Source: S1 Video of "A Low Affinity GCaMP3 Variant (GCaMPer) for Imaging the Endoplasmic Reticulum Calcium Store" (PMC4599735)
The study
The authors target a low affinity variant of the calcium indicator GCaMP3 to the lumen of the endoplasmic reticulum (ER) and test it as a reporter of stored calcium in human neuroblastoma cells, rat cortical neurons and human stem cell-derived cardiomyocytes.

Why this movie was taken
It is part of the first tests of the sensor in living cells. SH-SY5Y human neuroblastoma cells transfected with GCaMPer (10.19) (green, brighter when calcium in the ER is higher) are imaged live under flow at about 27-28 °C. Cyclopiazonic acid (CPA), a reversible inhibitor of the SERCA pump that loads calcium into the ER, is added and washed out in repeated rounds. The associated figure uses 10 µM CPA, then thapsigargin, an irreversible SERCA inhibitor; the caption does not say whether the movie includes thapsigargin. Single panel. The clock (upper left) runs from 0 to 125 min over 126 frames, about 1 min apart; compound additions are labelled lower right. Scale is not stated.

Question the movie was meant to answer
Does the sensor's fluorescence change in individual cells as the drug is added and removed, and if so, how and when?

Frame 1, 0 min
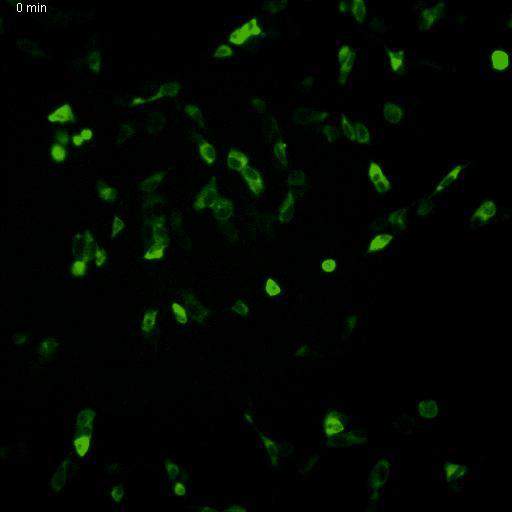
These SH-SY5Y neuroblastoma cells hold calcium in the ER by balancing two opposing flows: SERCA pumps use ATP to move calcium from the cytosol into the lumen, while leak pathways continually let it back out. Work in many cells puts free calcium at hundreds of micromolar in the lumen against roughly 0.1 micromolar in the cytosol, which is why a low-affinity sensor is needed to avoid saturation. CPA will block the pump and leave the leak unopposed, so GCaMPer should dim as the store drains. Washout should let SERCA refill it, probably with help from store-operated calcium entry across the plasma membrane.

No compound is labelled yet, so the cells are at baseline and their stores are presumably loaded. GCaMPer fills the cell body around a darker nucleus, and in several cells it traces a nuclear rim, as expected for a lumen continuous with the nuclear envelope. Brightness differs greatly between neighbours, probably mostly because transfection gave them different amounts of sensor, so each cell must be compared with its own baseline. A few compact, round cells glow evenly with no visible nucleus; they may be unhealthy or heavily overexpressing, and may respond poorly.

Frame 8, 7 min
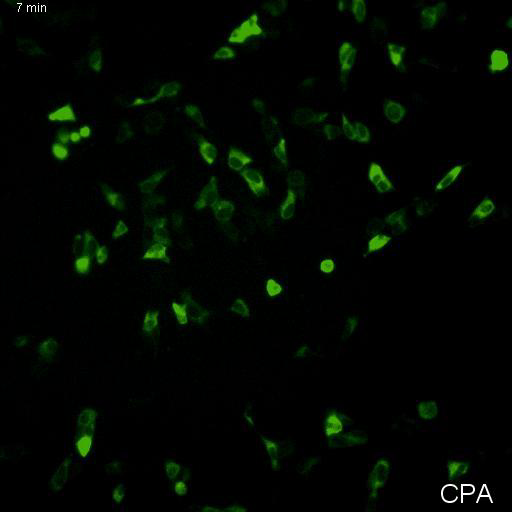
The ER stores have not visibly emptied yet. CPA is first labelled at 5 min, and two minutes later GCaMPer is about as bright in most cells as it was during the drug-free minutes, with nuclear rims still traced. That steady pre-drug signal gives each cell a usable baseline.

Some delay is expected. CPA must arrive with the flow, cross the plasma membrane and reach SERCA, and pump block does not itself release calcium. The store then falls only as fast as the leak allows, and calcium-binding proteins in the lumen, such as calreticulin, probably slow the fall in free calcium; the cool bath may slow it too. A small early loss could also escape the eye, especially in the brightest cells, which look close to display saturation.

Several cells shift or change outline slightly, including the bright cell at the base of the central column. This began before CPA, so it is probably ordinary motility, and local brightness changes there cannot be read as calcium.

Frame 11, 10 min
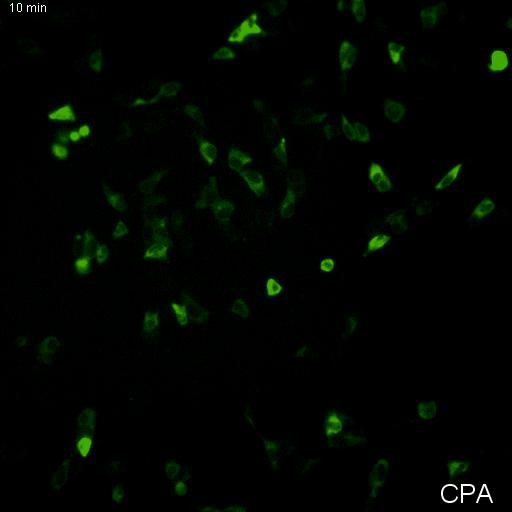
The ER stores are now draining. With SERCA blocked, leak runs unopposed, and GCaMPer dims progressively from 8 to 10 min in most cells across the field, about three to five minutes after CPA was labelled. The fall is gradual, as expected for passive leak rather than a sudden release through IP3 or ryanodine receptors. Cell outlines and many nuclear rims persist, so the sensor appears to remain in the ER while its calcium falls. Bleaching is unlikely after the steady baseline; a slight focus shift is harder to exclude, but recovery on washout would argue against both.

The faintest cells nearly vanish, whereas the brightest seem to resist, partly because display saturation hides their early loss. Indeed, two compact cells near the centre now reveal a darker interior, probably the nucleus, so their earlier even glow was at least partly saturation, not evidence of poor health. The small round bodies beside the wedge-shaped cell change less and remain uncertain.

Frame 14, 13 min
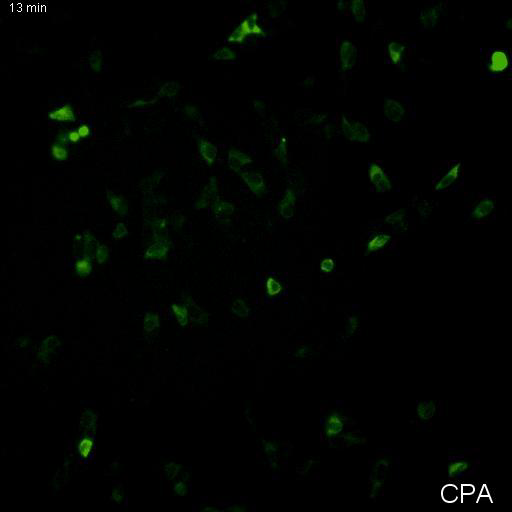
The ER stores keep draining under CPA, and the loss now shows in strongly expressing cells too. GCaMPer dims steadily from 10 to 13 min with no rebound, so leak still outpaces any remaining SERCA uptake. The two compact cells near the centre fade to rims around clearer nuclei, and the wedge-shaped cell also dims, supporting the view that display saturation had masked their early loss. Nuclear outlines remain readable in several fading cells, making a focus shift less likely as the main cause.

The small round bodies beside the wedge-shaped cell and the large round cell at the field's edge barely change. The large cell may still be saturated; the small bodies could be dying cells or debris whose fluorescence no longer follows a pumped store. A bright spot at one spindle cell's tip also outlasts its fading cell body, perhaps aggregated sensor or autofluorescence.

The remaining glow does not measure leftover calcium directly, since a low-affinity sensor responds little once calcium falls well below its working range.

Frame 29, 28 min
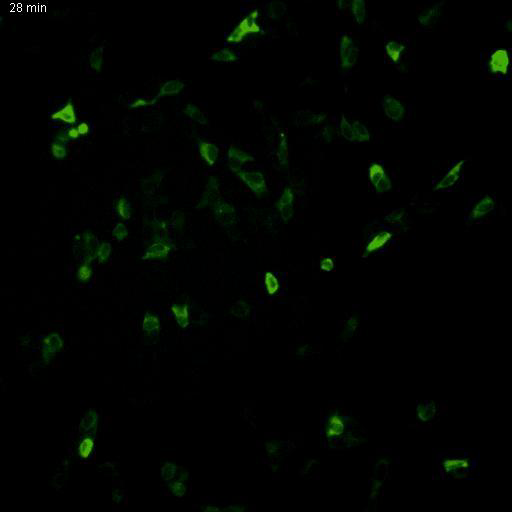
The ER stores are refilling, which shows the CPA block is reversible. The CPA label is gone by 16 min, yet GCaMPer keeps dimming to a low around 18 to 20 min, then rises modestly by 23 min and more strongly through 28 min. The lag probably reflects drug clearing from the bath and cells and leaving SERCA; until enough pumps restart, leak still exceeds uptake. Store-operated entry probably supplies much of the calcium SERCA now loads, though this sensor cannot see it.

The return occurs in most cells, often around the same clear nuclei, so bleaching or sensor loss cannot explain the earlier dimming, and a focus shift is now unlikely. Recovery is uneven: the wedge-shaped cell and the compact triangular cell near the centre brighten strongly, while the smaller round cell beside it and the cell below the small round bodies lag. Those bodies stay nearly constant throughout, supporting a signal unrelated to a pumped store. Brightness is still rising, so refilling may be incomplete.

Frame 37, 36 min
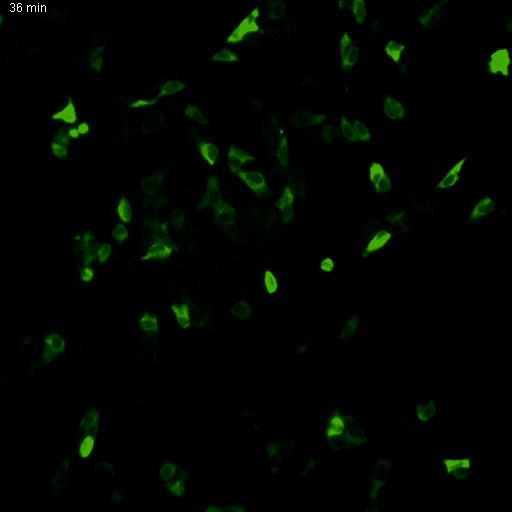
The ER stores are still refilling, with the pace slackening by the end. With no CPA label, GCaMPer climbs by roughly two fifths in moderately bright cells from 28 to 36 min, and very faint cells in the central cluster regain readable bodies and nuclear outlines. SERCA uptake therefore still exceeds leak, but the margin is probably shrinking: as luminal calcium rises, leak grows, the pump works against a steeper gradient, and store-operated entry should wind down. Saturation may also flatten the brightest cells, such as the wedge-shaped one.

The small round cell near the centre, slow to recover earlier, has now brightened clearly, so its pumps were delayed rather than lost. The compact cell beside it has lengthened since baseline and its nucleus fills in again until its glow is almost as even as before CPA, so its visible signal is essentially restored, though display saturation prevents judging whether its store is full. The cell below the small round bodies still gains little. At the base of the left-hand cluster, a round cell becomes more compact around 32 min, so its brightness partly reflects shape, not calcium.

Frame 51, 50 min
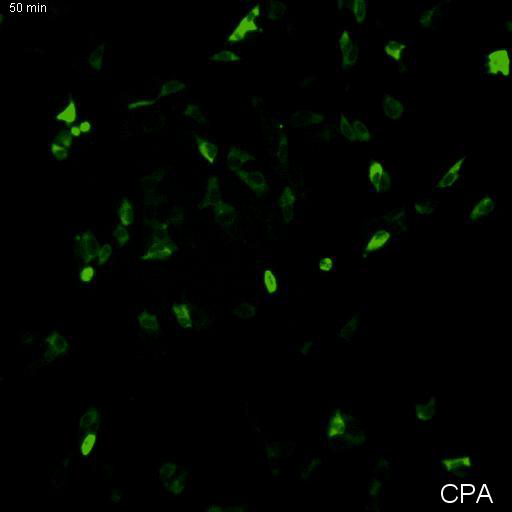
The ER stores have entered a second round of emptying. From 36 to about 45 min GCaMPer climbs only about another tenth in most cells, so SERCA uptake had come close to balancing leak. The CPA label returns by 45 min, dimming is slight at 48 min, and by 50 min it is plain across the field: the paired cells in the central column and the faint central cluster lose signal while keeping their outlines. This delay of a few minutes resembles the first round, as expected if drug arrival and passive leak again set the pace, and repetition with the drug makes bleaching or drift a poor explanation.

The small round bodies still do not follow the drug. The round cell at the base of the left-hand cluster fills in by 45 min, around when CPA is relabelled, and stays bright as neighbours fade. Rounding probably packs its ER into a thicker, saturated profile, perhaps before division or death, so it is a poor calcium readout. The cell below the small bodies also brightens in patches, probably from reshaping.

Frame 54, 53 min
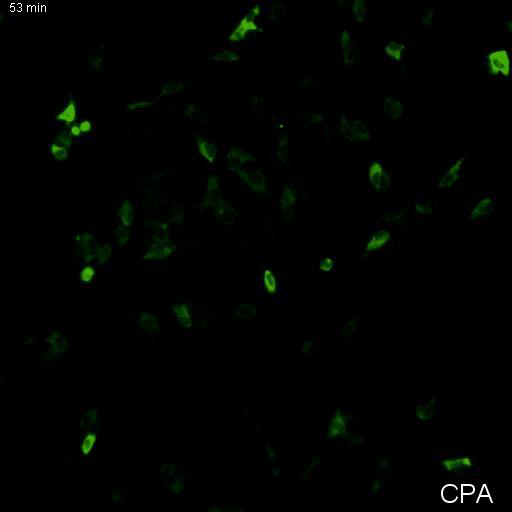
The ER stores keep emptying, now about eight minutes into the second CPA round. GCaMPer falls through 53 min across most of the field, including the paired cells in the central column and the faint central cells, some of which are now barely more than outlines. The loss is smaller from 52 to 53 min than before. Leak may be slowing as the lumen-to-cytosol gradient shrinks, but the low-affinity sensor also loses sensitivity as calcium falls, so the two cannot be separated here.

The compact cells near the centre again fade to rims around darker nuclei, so the same cells have responded to both exposures. The large cell at the field's edge, which resisted the first minutes of the first round and dimmed only modestly at its low point, now shows a darker interior patch, suggesting that it was saturated rather than unresponsive. The small round bodies and the bright spot at the spindle cell's tip still change little, further evidence that their signal does not report a pumped store.

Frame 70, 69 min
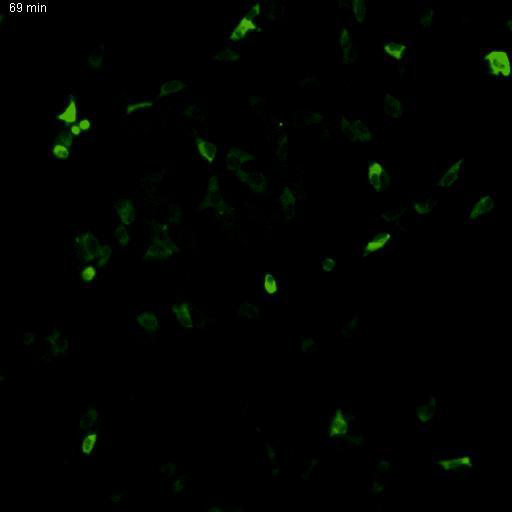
The ER stores have emptied and begun refilling for a second time, so SERCA in many cells survives a repeat CPA block, but refilling is clearly weaker than before. The CPA label is gone by 56 min, GCaMPer fades to a low around 58 to 61 min, edges up by 64 min and rises more clearly through 69 min. The lag resembles the first washout, consistent with slow drug clearance and pumps coming back progressively. Yet moderately bright cells have regained only about a third as much signal as they had 13 minutes into the first washout. Pumps still carrying drug, less calcium entry, or lost sensor could each explain that.

At the low point, the wedge-shaped cell and the large cell at the field's edge showed clear dark nuclei, and both have since brightened again. This confirms that they respond, with display saturation having hidden much of it.

Recovery differs sharply between cells. The compact cell near the centre is already bright, while its smaller round neighbour remains a dim ring. A touching pair of cells beside the faint central cluster, which had brightened well by 28 min in the first washout, also shows no rise yet. The round neighbour lagged before, so its delay may be a lasting property, but the pair's failure is new. The small round bodies still stay constant.

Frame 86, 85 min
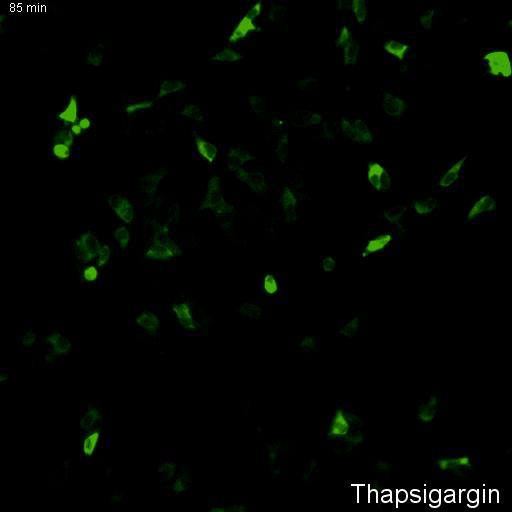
The ER stores have refilled only partly after the second CPA round and now face thapsigargin, though they are not yet visibly draining. GCaMPer rises slowly from 69 to about 80 min and is still edging up at 85 min, so SERCA uptake slightly exceeds leak. The typical cell has regained a little under half of its starting brightness, against more than four fifths before the second CPA round. Weaker pumping or calcium entry could explain this, but lost or bleached sensor could too. Several nearly invisible cells do regain bodies and nuclear outlines, and the large cell at the field's edge loses its dark patches as its signal returns to display saturation.

Cells diverge widely. The small round cell near the centre is still a dim ring, and the touching pair beside the faint central cluster stays at its low, almost half an hour after the CPA label went; their pumps or calcium supply may be impaired, or sensor lost. By contrast, the cell below the small round bodies, which gained little in the first washout, has brightened strongly from its low and nearly filled in, so its pumped store was not lost, though reshaping may add to the change.

Thapsigargin is labelled at 85 min. It is known as a high-affinity, effectively irreversible SERCA inhibitor (PMC13190474), so leak should soon dominate. The lack of dimming so far fits the earlier lag of a few minutes.

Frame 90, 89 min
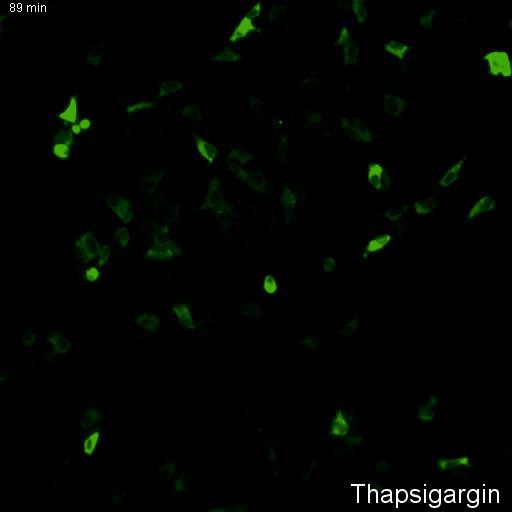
The ER stores are beginning to drain under thapsigargin. GCaMPer edges up slightly from 85 to 88 min, then falls at 89 min in many moderately bright cells: the faint central cells, the cells of the left-hand cluster and the paired cells in the upper right. The step is about 15% in one minute, far beyond the changes of about 3% or less per minute over the preceding ten minutes. Its spread across separate cells and its timing, about four minutes after the label, match the start of both CPA responses.

The similar lag suggests that drug delivery and passive leak set the early pace whichever inhibitor is used. Reversible and irreversible block should look alike at this stage; only a failure to recover would distinguish them, and only if the drug is washed out.

The wedge-shaped cell and the large cell at the field's edge still look full, as expected while display saturation hides early loss. The small round cell near the centre stays a dim ring and the touching pair beside the faint central cluster is still at its low, so they have little visible signal left to lose.

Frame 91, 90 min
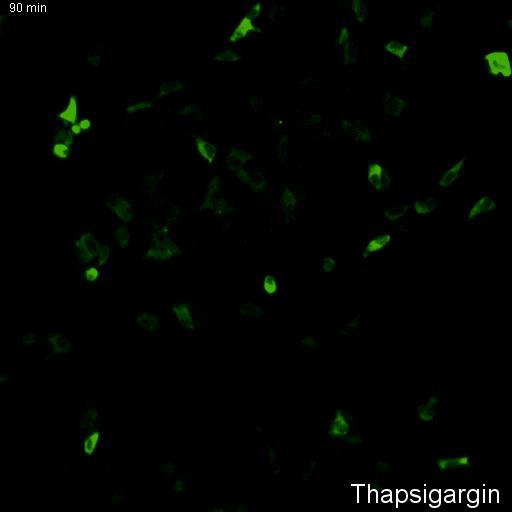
The ER stores are now draining rapidly under thapsigargin. GCaMPer drops by about another fifth from 89 to 90 min in moderately bright cells, a steeper step than the minute before, including the faint central cells, the paired cells in the upper right and much of the left-hand cluster. With SERCA blocked, continuing leak is the likely cause: other work shows that stopping the pump simply uncovers passive efflux that uptake normally balances (PMC9582130). The course over successive minutes resembles the early phase of both CPA rounds.

Strongly expressing cells are beginning to show it too: the large cell at the field's edge regains a darker interior patch, and the compact cell near the centre shows its nucleus a little more clearly, as expected when their signal drops out of display saturation. The wedge-shaped cell still looks full. The small round bodies beside it are unchanged, even at their dimmer edges, so the dimming is not a general loss of illumination. Irreversibility remains untested.

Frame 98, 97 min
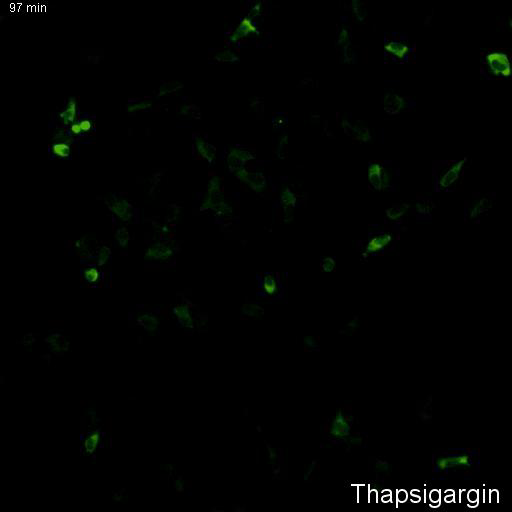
The ER stores have emptied much further under thapsigargin. GCaMPer falls most steeply in the first two minutes after 90 min, slows from 92 min, and is nearly flat from about 95 through 97 min. As after CPA, this flattening could mean that leak is slowing as the lumen empties, or that the sensor is nearing its calcium-poor floor.

The wedge-shaped cell, still full at 90 min, drops out of display saturation from 92 min and becomes patchy with dark gaps. The large cell at the field's edge now shows a distinct nucleus. The small round bodies beside the wedge-shaped cell stay constant, so illumination and focus are not the cause.

Cells do not dim equally: one in the left-hand cluster and two near the right-hand edge nearly vanish, while some spindle cells close to those two keep about half of the signal they had just before. Those spindle cells levelled off at a similar brightness at the CPA lows, so the remainder is probably each cell's own floor, such as calcium-free sensor or a pool that SERCA does not fill, rather than a slower leak. The small round cell near the centre remains a dim ring. Thapsigargin is still labelled, so irreversibility remains untested.

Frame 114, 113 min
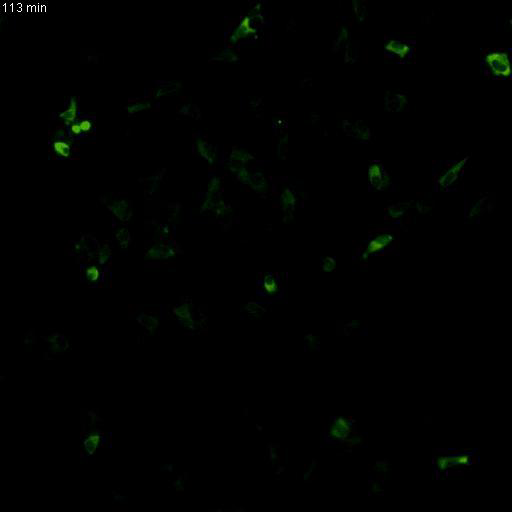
The ER stores stay depleted after thapsigargin is removed, the first direct sign here that this block does not reverse as CPA's did. The label is present at 100 min and gone by 101, yet GCaMPer stays low through 113 min with no cell region clearly brightening. About twelve minutes after the CPA labels went, roughly two thirds of cells had clearly gained signal in the first round and one third in the second. The fairest comparison is with cells that did refill after the second washout: the large cell at the field's edge and the compact cell near the centre now keep dark nuclei, and the wedge-shaped cell stays dim and patchy.

Thapsigargin is known to bind SERCA very tightly and hold it in a dead-end state (PMC13190474), so leak should keep the lumen low even if store-operated entry brings calcium into the cytosol. But refilling had already weakened from the first CPA round to the second, so declining capacity in the cells could contribute, as could slow clearance of this lipophilic drug.

Several cells still change shape, including a triangular cell in the lower field that becomes rounder, so wholesale cell death is an unlikely reason for the missing recovery. The small round bodies remain constant, arguing against lost illumination.

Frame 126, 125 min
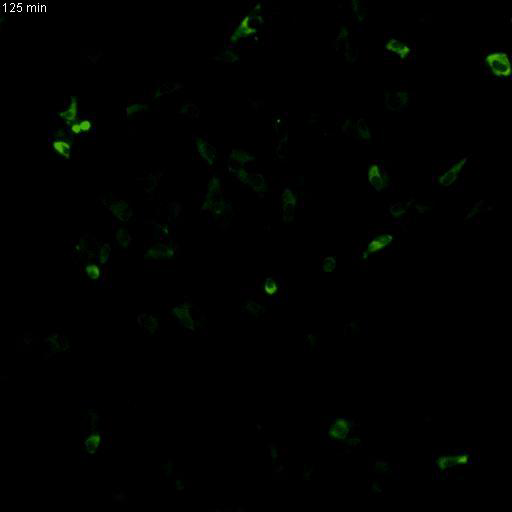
The ER stores remain depleted to the end of the movie, with no late recovery. GCaMPer stays low in most cells from 113 to 125 min, including the faint central cells, and the large cell at the field's edge and the compact cell near the centre keep clear dark nuclei. That is 24 minutes after the thapsigargin label went; by then the first CPA washout had refilled most cells and the second had partly refilled many.

The contrast fits thapsigargin's known tight SERCA binding: without working pumps, calcium entering the cytosol cannot be loaded into the lumen. Residual drug, longer exposure or accumulated stress from three challenges could also contribute, since refilling was already weaker after the second CPA round, and no final calcium addition shows that the sensor can still brighten.

Small changes do not look like refilling. The lower-field triangular cell rounds up, the compact cell's remaining crescent brightens slightly as the cell shrinks with little change in its total signal, and the round cell at the base of the left-hand cluster fades a little more. Many individual cells therefore reported two depletions that reversed at least partly and one not reversed within this recording, while a few had already failed to refill after the second CPA round.

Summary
SH-SY5Y cells keep their ER calcium high by balancing SERCA uptake against continual leak. CPA blocks the pump, so the store drains and GCaMPer dims. With CPA labelled from 5 min, dimming began at 8 to 10 min and reached a low around 18 to 20 min, after the label had gone (by 16 min). Most cells then brightened from 23 min and neared a plateau by about 36 to 45 min, as uptake overtook leak and approached a new balance. The typical cell came back to more than four fifths of its starting brightness.

A second CPA exposure, labelled by 45 min and gone by 56, gave a similar loss: dimming by 48 to 50 min and a low at 58 to 61 min. Recovery was slower and weaker, still creeping up at 88 min with the typical cell a little under half of its starting brightness, and a few cells did not recover. Thapsigargin, labelled by 85 min, caused dimming from 89 min that was steepest over the next two to three minutes and nearly flat by 95 to 96 min. Its label was gone by 101 min, yet cells stayed dim to 125 min, consistent with its known tight SERCA binding (PMC13190474). Small round bodies held constant throughout, arguing against loss of illumination.

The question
Yes: GCaMPer fluorescence falls and recovers in individual cells as CPA is added and removed. The movie answers this clearly for direction and timing, but only partly for size. Dimming starts three to five minutes after the label appears; recovery starts about seven or eight minutes after it goes.

The 0, 10 and 13 min frames show the first loss and 28 to 36 min its recovery; 50 to 53 min and 69 to 85 min show a repeat loss and a partial recovery. The 89 to 97 min frames show loss under thapsigargin, and 113 to 125 min no recovery, even in cells that had refilled after the second CPA washout. Display saturation, shape changes and uncalibrated brightness prevent conversion to calcium concentration, and no final calcium addition confirms that the sensor could still brighten.

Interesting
1. Individual cells changed their capacity to refill. The small round cell near the centre and a touching pair beside the faint central cluster recovered well by the end of the first washout and not at all after the second, whereas the cell below the small round bodies gained little after the first and brightened strongly after the second. The observation is secure, its cause unknown: SERCA activity, calcium entry, sensor loss or reshaping could differ. Ratiometric imaging against a calcium-insensitive ER marker, with a viability dye, would help separate these.

2. Post-washout plateaus fell from round to round, from about 84% to about 45% of starting brightness in the typical cell. The trend is secure. Refilling may be incomplete, perhaps from residual CPA or limited calcium entry, but bleaching, sensor loss or reshaping could contribute. In the same study's neuron movie, brightness returned to about its starting level after both CPA rounds, so the decline is not inherent to the sensor. A no-drug control, longer washouts and raised external calcium would test it.

3. Under thapsigargin, two cells near the right-hand edge nearly vanished while nearby spindle cells kept about half of their signal. Those spindle cells had levelled at a similar brightness at both CPA lows, which points to a cell-specific floor, such as calcium-free sensor or a pool SERCA does not fill, more than to slower leak. I am moderately sure. Adding an ionophore with a calcium chelator, to find each cell's true minimum, then measuring decay rates above that floor, would test it.

